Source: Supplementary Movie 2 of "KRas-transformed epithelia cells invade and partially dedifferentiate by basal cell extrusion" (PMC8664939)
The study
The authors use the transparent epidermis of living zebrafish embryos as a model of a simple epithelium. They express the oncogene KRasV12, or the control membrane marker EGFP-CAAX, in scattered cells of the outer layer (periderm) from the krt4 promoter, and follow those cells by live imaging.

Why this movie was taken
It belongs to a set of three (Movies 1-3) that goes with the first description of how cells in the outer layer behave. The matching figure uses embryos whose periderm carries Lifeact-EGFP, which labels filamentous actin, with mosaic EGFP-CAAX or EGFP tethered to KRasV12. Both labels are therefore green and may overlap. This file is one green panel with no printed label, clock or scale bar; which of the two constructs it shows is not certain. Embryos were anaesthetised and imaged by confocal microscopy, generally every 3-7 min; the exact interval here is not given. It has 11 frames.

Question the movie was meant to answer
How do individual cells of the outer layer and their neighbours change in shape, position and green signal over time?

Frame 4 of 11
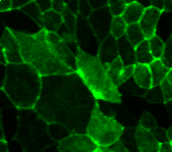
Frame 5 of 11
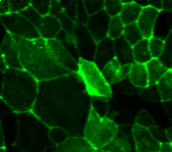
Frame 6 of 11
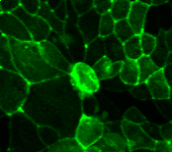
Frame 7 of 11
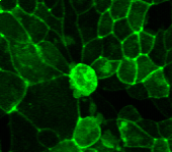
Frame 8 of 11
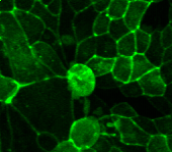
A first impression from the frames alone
A second border between periderm cells fades out beside the extrusion site, and its end vertex later breaks up. Seen: in frames 4-8 a faint line divides two dim neighbours and ends at a labelled vertex on each side. It weakens and is not distinguishable by about frames 9-10, leaving what looks like one large cell with a small bright punctum inside. The lower vertex is still bright in frame 10 but becomes scattered puncta in frame 11, as expected if a tricellular junction is no longer needed. Inference: this could be a second fusion, in a different pair from the one in the notes, and would make fusion a regional response to nearby extrusion. The last note saw the puncta but did not connect them to a lost border. Alternatives are a faint border falling below detection or out of plane, or a neighbour exchange. Both cells are dim, so label mixing cannot be used as evidence.

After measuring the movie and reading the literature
Two skin cells lose their shared border
In one movie of living zebrafish skin, the visible line between two neighbouring cells disappeared while a cancer-gene-bearing cell nearby was being squeezed out, leaving what looks like one cell, though whether the two truly fused was not tested.

The tests that would prove fusion, namely mixing of cytoplasm, two nuclei in one outline, or a junction marker through depth, cannot be run on this single green projection. What follows rests on one border in one movie.

The movie shows a KRasV12 cell rounding and leaving the zebrafish outer skin. Above and to its right, a faint line divides two dim cells. The first reader saw the line vanish and proposed fusion.

The disappearance is real. Contrast above the local background is about 17 grey levels in frames 4-5, about 10 in frames 6-8, and 0 in frames 9-11. Searching other endpoints finds at most 2.9 in the late frames, inside the range of 11 of 15 comparison lines (-1.8 to 3.7), while an artificial border of similar strength is recovered at 5.3-11.6. The authors' stills agree: the line is there at 0:00 and 0:24 and not at 0:37.

Some measurements are less clean. The upper half of the best line in frame 9 keeps a contrast of 5.5. A stricter test agreed in sign but had little power, and in it a third wall that is faintly visible scored only 1.7-1.9 in frames 10-11. A very faint remaining border is therefore not excluded.

Neither cell shrinks away: the halves are 369/490 pixels in frame 8 and 403/486 in frame 9. That argues against neighbour exchange. The lower vertex stays bright to frame 10 and is puncta in frame 11. Its cusp was opening well before the loss, brightness between the halves had fluctuated earlier, and the bright punctum came first, so none of these supports fusion.

Fusion of this pair is the simplest reading, at about 50%; a junction persisting without detectable actin is the main rival, at about 30%. That extrusion triggers it is untested. No clear repeat was seen in 4 movies opened, including 2 with extrusion, though only sampled frames were viewed and those extrusions were basal. A second pair in this movie was noted by eye and not measured.

The source paper does not mention neighbour fusion in the passages read. The nearest work opened is on fly wounds, where border loss was proved to be fusion. Eight searches found no report in zebrafish periderm. What remains new is one unproven candidate, best settled by the raw z-stack and a repeat with nuclear and junction markers.

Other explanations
1) The junction persists but its actin signal is below detection or outside the projected planes (about 30%). For: always faint, halved by f6, interior brighter in f10-11, possible upper remnant in f9, vertex bright and its angle unchanged in f9, and a visible faint edge elsewhere scored only 1.7-1.9 in one test. Against: injected borders are recovered by the detrended test; the published still also lacks the line. Raw stack needed. 2) Sister cells with incomplete or regressing division (about 10%). For: similar size and brightness in f5-7. Against: in f2-3 they differ in brightness and look separate; their birth is not in the movie. 3) Neighbour exchange or a cell shrinking or leaving (about 5%). Against: both halves keep their area f8-9. 4) Drift, bleaching or display (about 5%). Against: two measured walls hold and no frame is repeated. Frame spacing is uncertain: stills matching by eye f4, f6 and f9 are labelled 0:00, 0:24 and 0:37, which no even interval fits, so the step may be less abrupt than it looks.

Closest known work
Nearest, opened: PMC13597085, Drosophila pupal notum after laser wounding: borders break down, GFP mixing proves fusion, about half the cells near a wound fuse, mostly within an hour. Same: a border between neighbours is lost near cell loss and the pair takes one outline. Differs: fly, laser wound, junction marker, mixing test, 235 borders. What is left as new: one candidate border loss in zebrafish periderm near an oncogenic extrusion with no imposed wound, fusion unproven. It also cites multinucleate cells in damaged zebrafish epicardium, by endomitosis (Cao et al. 2017, not opened). Opened by keyword: PMC4169241, zebrafish periderm cell size; no fusion passage found. Abstract openings only, not opened: PMC7860123 (adult fly wound polyploidy by fusion and endoreplication); PMC5688123 (transient zebrafish cardiomyocyte fusion); PMC10958491 (asynthetic fission of zebrafish skin cells); PMC6224566 (Src extrusion in zebrafish).

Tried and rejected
Both-sides ridge statistic: low power because of the left-right brightness gradient; replaced by locally detrended contrast. The replacement was chosen after seeing the first, so both are reported. Wide random-line null: contaminated by walls and puncta (sd 5-8, max 14.9). Brightness equalisation as mixing: rejected, it varied before the loss. Cusp opening as lost tension: rejected, it opened before the loss. Punctum as fusion remnant: rejected, present in f8. Regional response to extrusion: not supported, 0 of 2 other extrusion movies, sampled frames only.

